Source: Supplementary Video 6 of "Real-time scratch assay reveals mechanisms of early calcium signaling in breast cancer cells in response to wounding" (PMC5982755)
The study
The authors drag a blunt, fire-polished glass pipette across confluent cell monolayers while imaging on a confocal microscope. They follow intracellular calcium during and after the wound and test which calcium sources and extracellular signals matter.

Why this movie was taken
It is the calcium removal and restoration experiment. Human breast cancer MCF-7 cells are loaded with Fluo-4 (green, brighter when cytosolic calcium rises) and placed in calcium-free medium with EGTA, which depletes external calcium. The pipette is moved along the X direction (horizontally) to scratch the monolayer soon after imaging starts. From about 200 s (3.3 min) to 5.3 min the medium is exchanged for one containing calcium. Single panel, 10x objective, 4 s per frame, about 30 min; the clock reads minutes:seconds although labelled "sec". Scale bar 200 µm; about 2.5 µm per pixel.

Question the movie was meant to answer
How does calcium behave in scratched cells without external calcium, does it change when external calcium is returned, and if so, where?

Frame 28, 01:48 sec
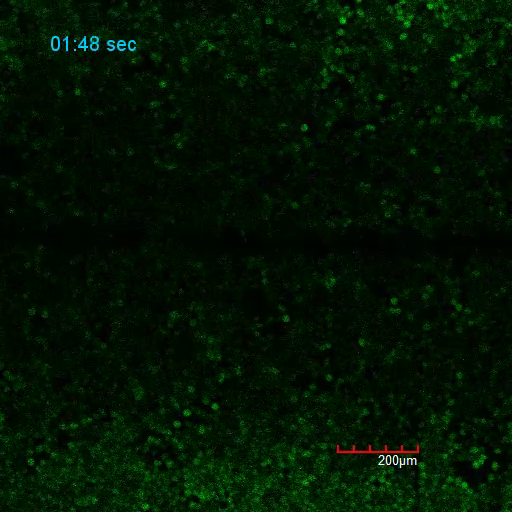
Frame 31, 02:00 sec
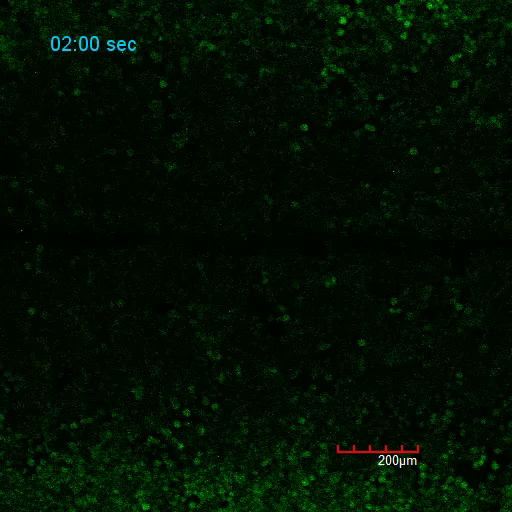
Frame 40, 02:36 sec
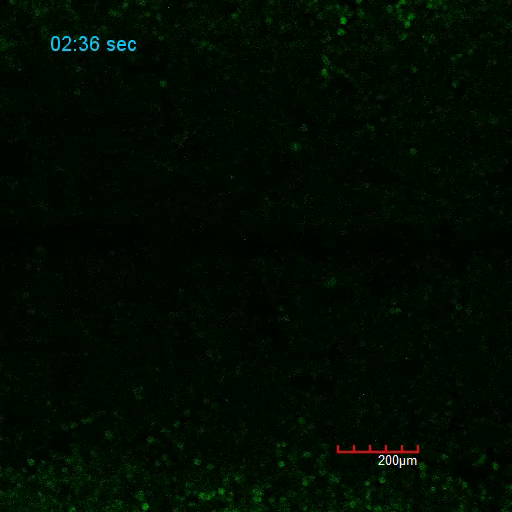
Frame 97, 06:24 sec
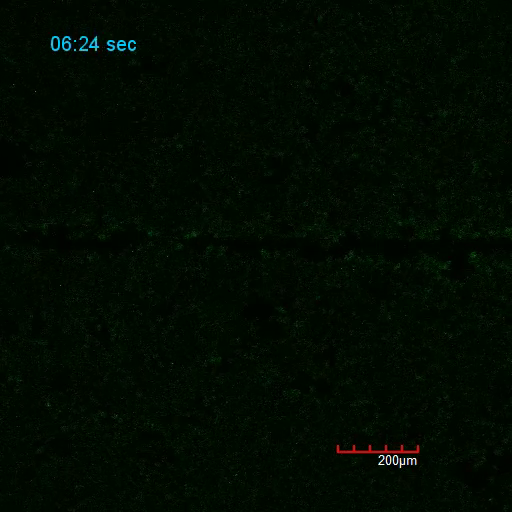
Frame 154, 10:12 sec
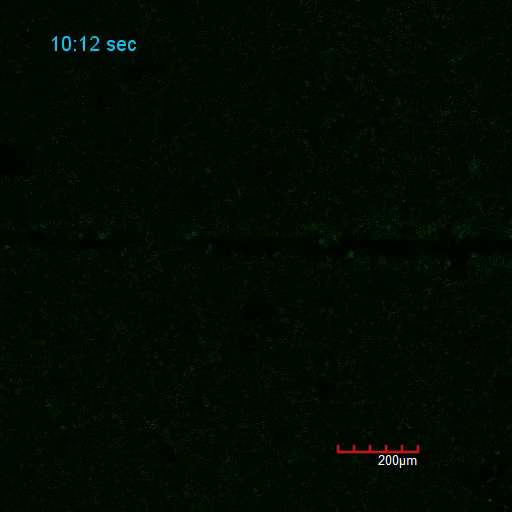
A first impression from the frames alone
Wound-edge cells keep a hidden ability to admit calcium for about four minutes without it. Seen: edge cells show no excess calcium in EGTA, then nearly twenty flare one after another within about 50 s as calcium returns. Many last about a minute, and few remain by 7-8 min. Established: membrane resealing needs external calcium. Inference: EGTA may have kept small tears open, so restoration lets calcium in and then allows the holes to close, with flare length reporting repair time cell by cell. Channels specific to the edge would give a similar picture.

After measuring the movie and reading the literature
Returned calcium re-enters wound-edge cells, mostly briefly
In one movie, when calcium was put back about four minutes after a calcium-free scratch, 50 cells along the wound brightened within about 50 s; half were bright for less than about a minute and five stayed active to the end, an edge-specific rescue the authors already report, while how the calcium gets in is untested.

The decisive tests are missing: no sham exchange without calcium, no channel blocker and no impermeant dye at restoration were found. What follows separates what is seen from what is inferred.

Seen. Before calcium returns, edge cells show no excess. As the whole field brightens, 50 edge cells cross threshold within about 50 s, and 71 do so at some time, against 4 to 11 spots in comparable strips elsewhere, many of which are also early. The response is strongly enriched at the edge, not exclusive to it. A typical early flare lasts 58 s at half height; 18-19 of 50 are active at about 8 min and 5 at 29.7 min. The reader undercounted the flares and slightly understated persistence.

In five other movies, edge brightness persists in 3 of 3 with external calcium, including thapsigargin and apyrase, and in 0 of 2 without it. Late new edge rises also occur in continuous calcium (11, 6 and 4 cells), but none without calcium. Calcium entry at the edge is therefore the likely source, about 90%; restoration itself was seen in one movie only.

The authors already report this. Figure 6 shows and plots the edge rescue, and the text concludes that a constitutively active membrane flux was inhibited and then rescued. Figures 4 and 5 and Supplementary Figure 3 show the EGTA block. They call the rescue lasting; cell by cell, most of it is transient. That timing is what is left as new.

Inferred. The reader proposed tears held open by EGTA, with flare length reporting repair time. Damaged cells exist at the wound and resealing needs calcium (abstract), so tears remain possible. A leaky cell should lose dye. Against unselected edge pixels at the same distance, flaring cells were equal before the scratch, slightly brighter in EGTA and no faster to fade. Against cells chosen for brightness just after the scratch they were dimmer in 40 of 49 pairs, as tears would predict, although the deficit had gone in EGTA. Both comparisons are biased by selection, and cells that lost their dye could not flare visibly, so this is modest evidence against long-open tears. In MCF-7, holes close in 5-7 s but calcium clears in about 45 s; flare length would then mostly measure clearance. The laboratory's later MCF10A work points to TRPM8 driven by NOX2, and persistent cells in the PI movie overlap damaged nuclei only at chance.

I put channels as the main route at about 55% and tears as the main cause of brief flares at about 20%. An impermeant dye just before restoration, a sham exchange and a TRPM8 blocker would decide it.

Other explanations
1. Tears held open by EGTA as main cause of brief flares (the reader's reading): about 20%. For: many wound cells are PI-positive; brief flares suit an opening that closes. Against, moderately: leaky cells should lose Fluo-4, but the 50 early cells, compared with unselected edge pixels at matched distance, were equal before the scratch (8.36 vs 8.40, p 0.63), slightly brighter in EGTA (7.25 vs 6.85, lower in only 11 of 50) and at the end (10.96 vs 9.69), with the same early decay ratio (0.48 vs 0.52, p 0.38). One comparison went the other way: against non-flaring cells picked as peaks just after the scratch, flaring cells were dimmer then (41.7 vs 64.8, lower in 40 of 49), as dye loss would predict; but those controls were chosen for brightness at that time, and the deficit was gone in EGTA (7.23 vs 7.22) and absent against unselected pixels. Both comparisons carry selection: matched pixels include gaps, favouring flaring cells, and flaring cells must have kept dye. In MCF-7, laser holes close in 5-7 s and calcium clears in about 45 s, so even with tears flare length would mainly reflect clearance; 'flare length reports repair time' is not supported.
2. Store-operated entry as cause of the edge excess: about 15%. It, or simple recovery of resting calcium, may explain the field-wide rise (8.2 at start, 10.2 after). Against as sole cause: far cells also had the wave but seldom flare.
3. Flow or ATP from the exchange: 5-10%; not testable here. Against: edge enrichment and timing with the field-wide rise.
4. Focus or display artefact: <3% for focal flares; may contribute to the uniform rise.

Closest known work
PMC5982755 (source, opened): same data and main conclusion; left as new is only the per-cell timing (median 58 s; 18-19 of 50 active at 8 min).
PMC7584994 (opened): same laboratory; persistent mechanically evoked influx in breast cells depends on NOX2, microtubules and TRPM8 and is removed by 0Ca/EGTA. Differs: MCF10A; no calcium return in the passages read.
PMC7895973 (opened): MCF-7 laser holes close in 5-7 s, calcium clears in about 45 s. Differs: laser wound in single cells with calcium present.
PMC4814109 (opened): SLO and scrape wounds with and without calcium; abstract states resealing needs calcium. Differs: dye-entry assays, no delayed return in the passages read.
PMC11023258 (abstract only): membrane disruptions trigger calcium waves in corneal epithelium.
Searches for calcium return after calcium-free wounding gave only the source paper as a direct match or none.

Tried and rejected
Automatic wound rows were wrong for s003 and s008; discarded and redone. The first per-pixel flare list mixed flares with the field-wide rise; replaced by a check. No arrival front in onset times. Repeat flares rare, 3 of 50. PI overlap showed no enrichment, but the overlay could miss a small excess. Dye-loss test: matched to cells selected for brightness after the scratch, flaring cells were dimmer early (40 of 49), which would favour tears; matched to unselected pixels this vanished.

